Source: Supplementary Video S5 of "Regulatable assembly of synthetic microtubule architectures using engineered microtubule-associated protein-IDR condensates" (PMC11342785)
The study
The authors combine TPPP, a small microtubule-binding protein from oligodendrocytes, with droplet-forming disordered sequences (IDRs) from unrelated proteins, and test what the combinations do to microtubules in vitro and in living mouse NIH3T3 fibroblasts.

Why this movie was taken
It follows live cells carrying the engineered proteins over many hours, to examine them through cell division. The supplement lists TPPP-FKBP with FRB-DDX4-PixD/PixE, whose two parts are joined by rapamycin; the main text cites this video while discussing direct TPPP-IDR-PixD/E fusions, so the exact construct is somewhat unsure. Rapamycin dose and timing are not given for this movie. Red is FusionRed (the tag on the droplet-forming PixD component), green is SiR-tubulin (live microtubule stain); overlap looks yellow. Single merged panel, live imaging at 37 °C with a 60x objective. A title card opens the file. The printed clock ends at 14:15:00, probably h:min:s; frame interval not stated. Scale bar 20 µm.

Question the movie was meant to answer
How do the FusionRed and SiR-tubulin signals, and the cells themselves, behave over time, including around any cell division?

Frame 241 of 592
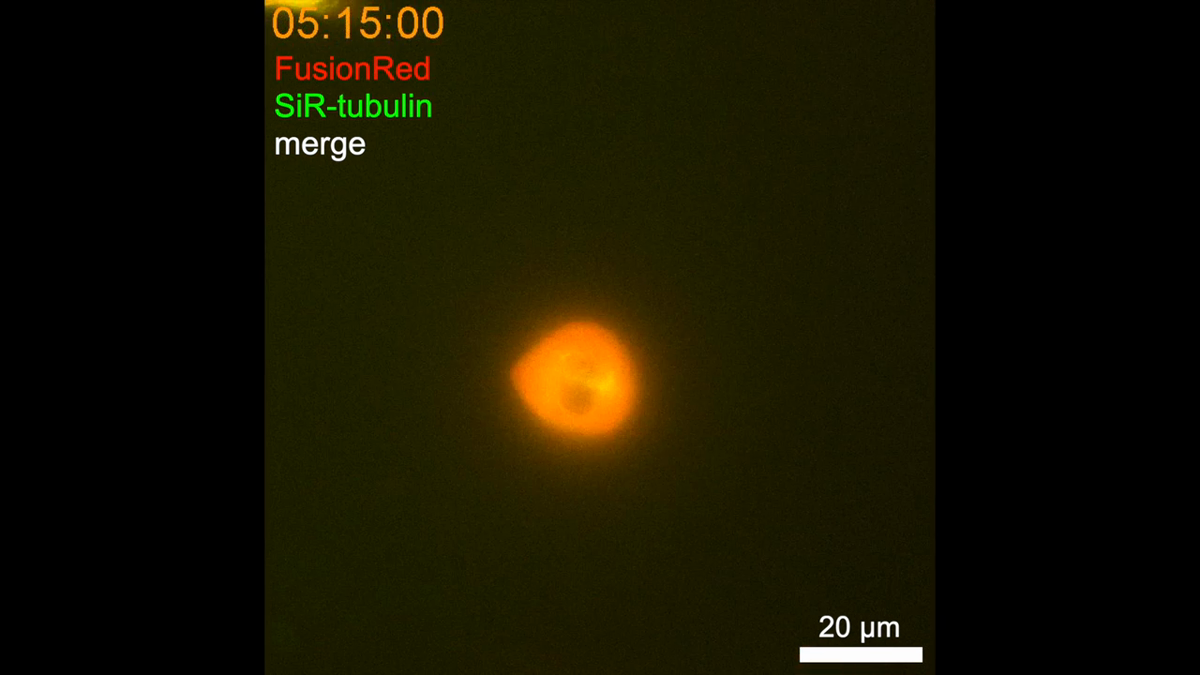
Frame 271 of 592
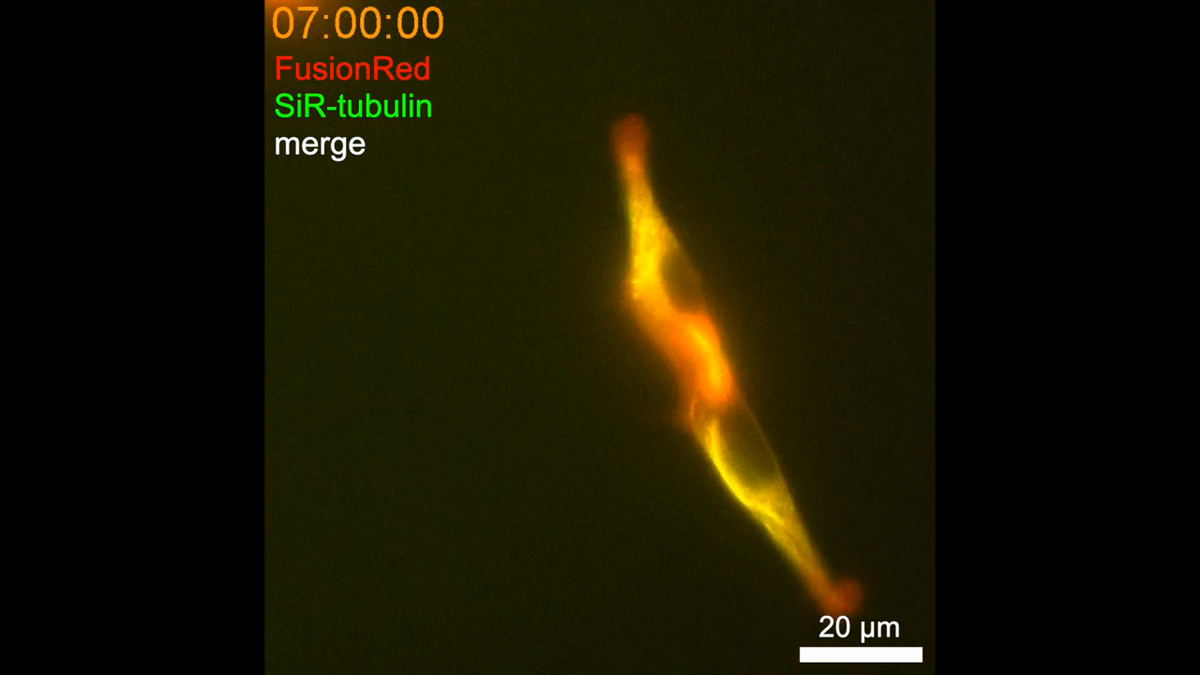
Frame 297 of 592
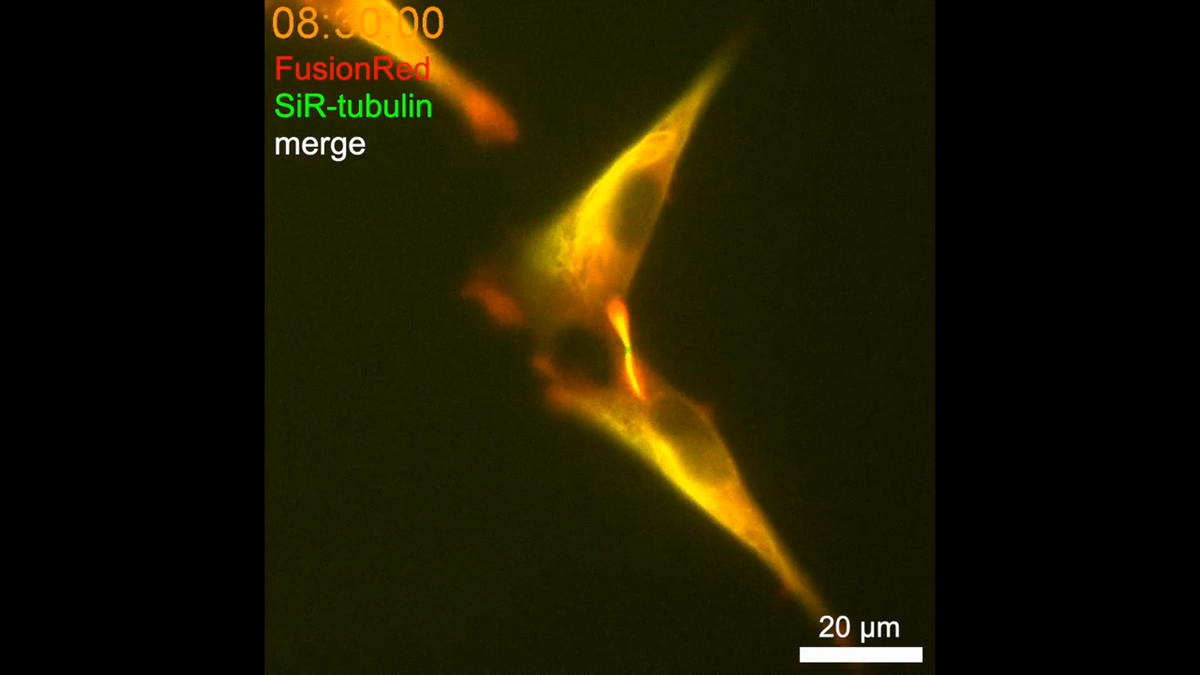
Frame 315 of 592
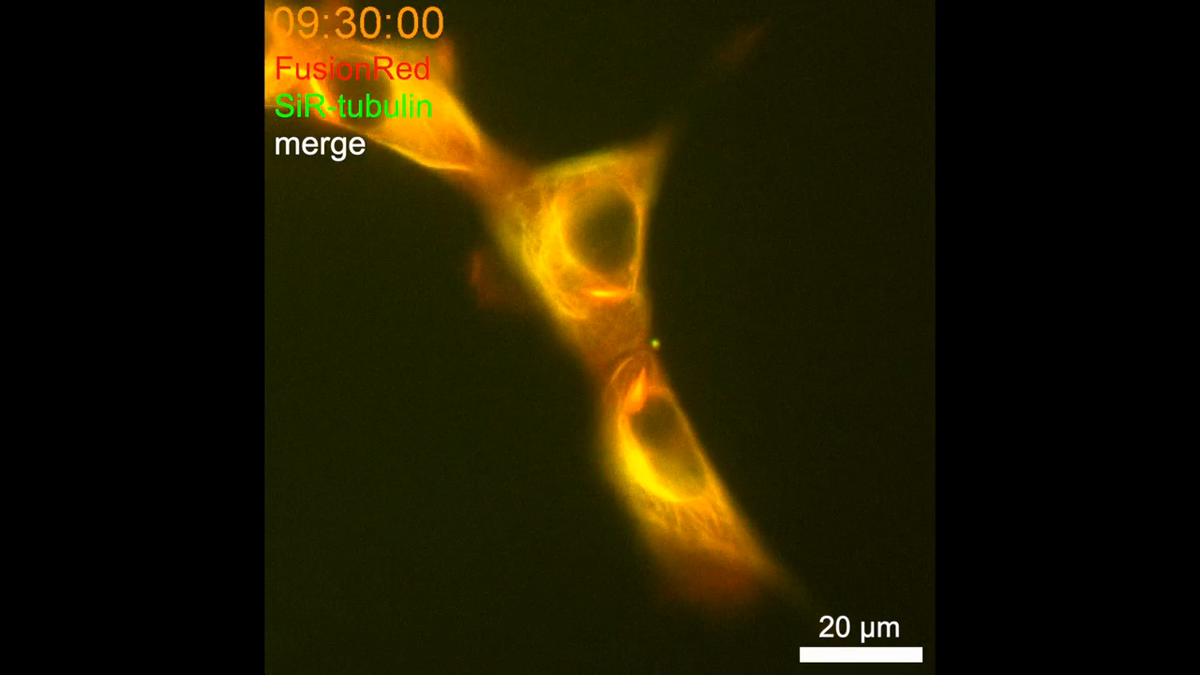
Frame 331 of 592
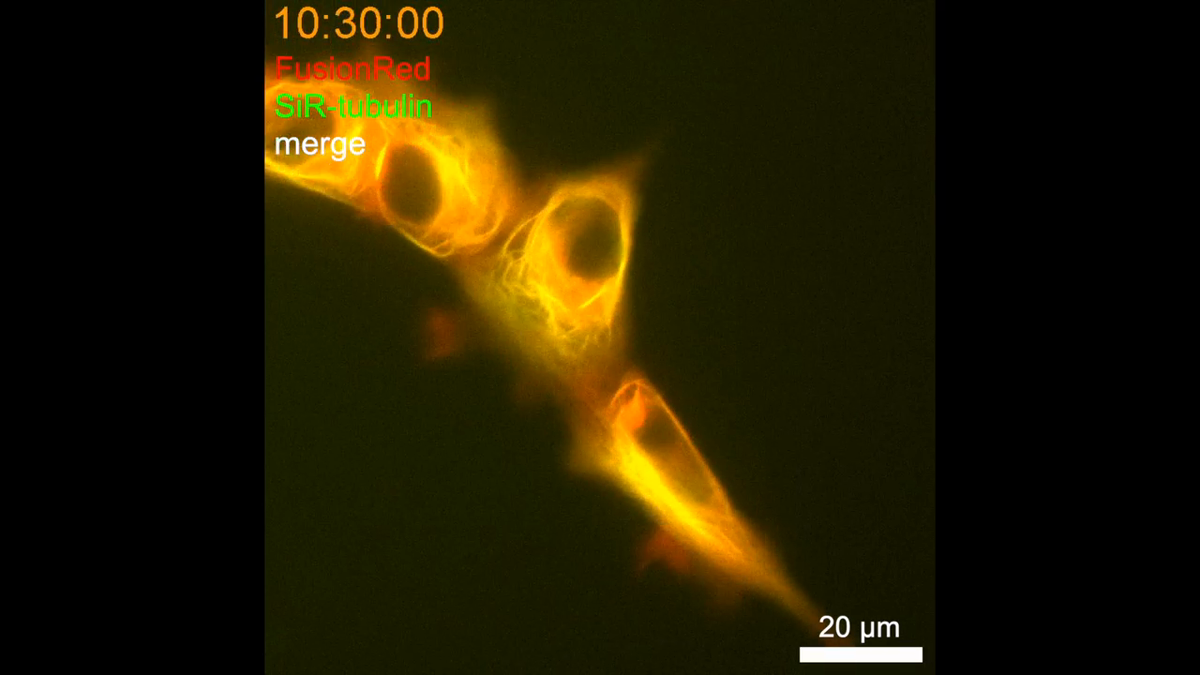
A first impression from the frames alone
The interphase coat appears to be lost at mitosis and to return first on the central spindle. Frames: a thick coated cage surrounds the nucleus at 4:45. The rounded cell shows mainly diffuse FusionRed at 5:15-5:45. The notes record only fine, faintly coated microtubules plus a dense bar at 6:15, and bundles are back beside the nuclei by 6:45-7:00. Established knowledge: native TPPP largely leaves microtubules in mitosis in NRK cells (PMC7072251, cited in the notes). Inference: multivalent droplet-forming sequences do not override this cell-cycle release, so bundles are rebuilt and not simply passed on. This qualifies the title card. Rounding blur could hide short remnants.

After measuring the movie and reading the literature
Engineered microtubule bundles vanish at mitosis, then rebuild
In one clearly filmed dividing cell the cage of engineered microtubule bundles disappeared as the cell rounded up, and in two of two readable divisions the engineered protein was next strongly seen on the bridge between the daughters before bundles re-formed around their nuclei; the authors already report the loss and rebuilding, and the natural protein TPPP follows a similar schedule.

What cannot be tested here comes first: there is no photoconversion, TPPP mutant, chromosome marker or dividing control without the droplet-forming part, so the cause of any release is open. Five other movies showed no clear division at the sampling used.

The file itself holds three divisions. In the first, a fibroblast loses its coated cage between 5:00 and 5:15, is round until 5:45, shows a bright bar at 6:00 and has bundles beside both nuclei at 6:45-7:00. Blur alone can erase fine texture, but leaves the red/green ratio at 1.47, while the cell moves to above 2. In pixels that are not clipped, red-green fine correlation falls from 0.93 to 0.35 and recovers to 0.92. The ratio change also reflects a roughly 35% fall in SiR-tubulin, so it does not prove coat release. Cage loss is thus clear in 1 of 3 divisions; the second is hidden by a neighbour and clipping, and the third cell had little coat to lose.

That third division, the upper cell of recording 2, is the most informative, being mostly unclipped. Its midzone is visible in SiR-tubulin at 2:30 with no FusionRed peak. At 2:45 red is at the two ends. At 3:00 it is intense on both flanks while the centre equals its surroundings, 43 against 42, though tubulin there is strong. A coated arc by a nucleus is first evident at 4:00. The first division's bridge also has a red-poor centre by 7:30-8:15. So a strongly coated bridge precedes perinuclear bundles in 2 of 2 readable divisions, but 'first on the central spindle' is too broad: the arms are coated, and in the unclipped case the midzone was first nearly bare.

The main part is already published. The authors write that the structures disassemble at the onset of mitosis and rapidly reassemble after division, citing this video, and Fig. 4E shows two bright arms and daughter cages. Only the caption and title card speak of bundles passed on. Native TPPP detaches around mitotic entry and is re-enriched on furrow microtubules, and midbody arms are a known territory. The reader's correction of the title card stands. The claim that multivalency fails to override regulated release is plausible but untested. I rate interest low: an ordinary, already stated result with a small unreported detail in two bridges.

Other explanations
1) Defocus and clipping hide a persisting cage: about 10%. For: edge sharpness falls 10.7 to 6.7, 31-45% of red pixels clip, blur reproduces the texture loss. Against: blur does not change red/green; no thick cage once the cell flattens at 6:15. Short remnants remain possible. 
2) Microtubules depolymerise at mitotic entry and the coat merely loses its substrate: about 45% as main cause. For: summed SiR-tubulin drops about 35% from 5:00 to 5:15, and its texture falls with red. Against: in division 3 dense midzone microtubules existed at 2:30-2:45 with little FusionRed, so microtubule presence alone is not enough; but that cell expresses little, and native TPPP begins to detach before envelope breakdown. 
3) Regulated cell-cycle release despite multivalency (the reader's idea): about 40%. For: native precedent; uncoated midzone in division 3. Against: no mutant, no drug, no control; midzone proteins could simply exclude it. 
4) The bridge is red only because it is thick and dense: about 15%. For: in division 1 red clips, so its true contrast is unknown; whole-bar red and green contrasts at 3:00 in division 3 are alike (4.1 and 4.4). Against: along that same bar red varies about 6-fold while green varies only about 1.2-fold.

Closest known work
PMC11342785 (source; opened, passages and Figs 4-6): same video; disassembly, reassembly and reformation at the division site are stated. Not stated: the order and the red-poor centre (although the gap is visible in Fig. 4E). 
PMC7072251 (opened, passages): nearest other paper, a review of EGFP-TPPP in NRK cells citing Lehotzky 2004. TPPP begins to detach before envelope breakdown, is freer from prophase to late anaphase, is kept only on spindle microtubules and centrosomes, then is preferentially enriched on microtubules spanning the furrow. Same schedule; differs in having no added droplet-forming clusters, and the passages do not describe a bare centre. 
PMC6778137 (opened, one passage): midbody arms flanking the core are a known protein territory (CPC, KIF20A). Arms pattern is therefore of a known kind. 
PMC7160116, PMC8500333 (openings only): TPPP upregulation and mitotic phenotype; PRC1 at the central spindle. Background. 
Left as new: only that the clustered version keeps roughly the native schedule, plus the arm-first, bare-centre detail in two bridges.

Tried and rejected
Blur control: reproduces the texture fall, so texture alone is not evidence of loss; does not reproduce red/green. 
Clipping check: restricted to unclipped pixels, the correlation and ratio changes remain. 
Summed FusionRed fell 11% on rounding, but clipping makes this unusable, so I withdraw it as evidence. 
Green-rich aster at 4:45 as early release: green/red 1.08 against 0.89 in the cage, but 92% of cage pixels clip; not claimed. 
Division 2 as replicate: overlap and clipping; not counted. 
Metaphase spindle coating in division 1: red clipped, cannot tell. 
First window placement for division 3 caught the neighbouring cell or missed the bar at 2:30, 2:45 and 3:30; replaced by a check. In a check the last two windows (3:15, 3:30) captured one arm only and are not used for the centre. 
Searches found no closer case.

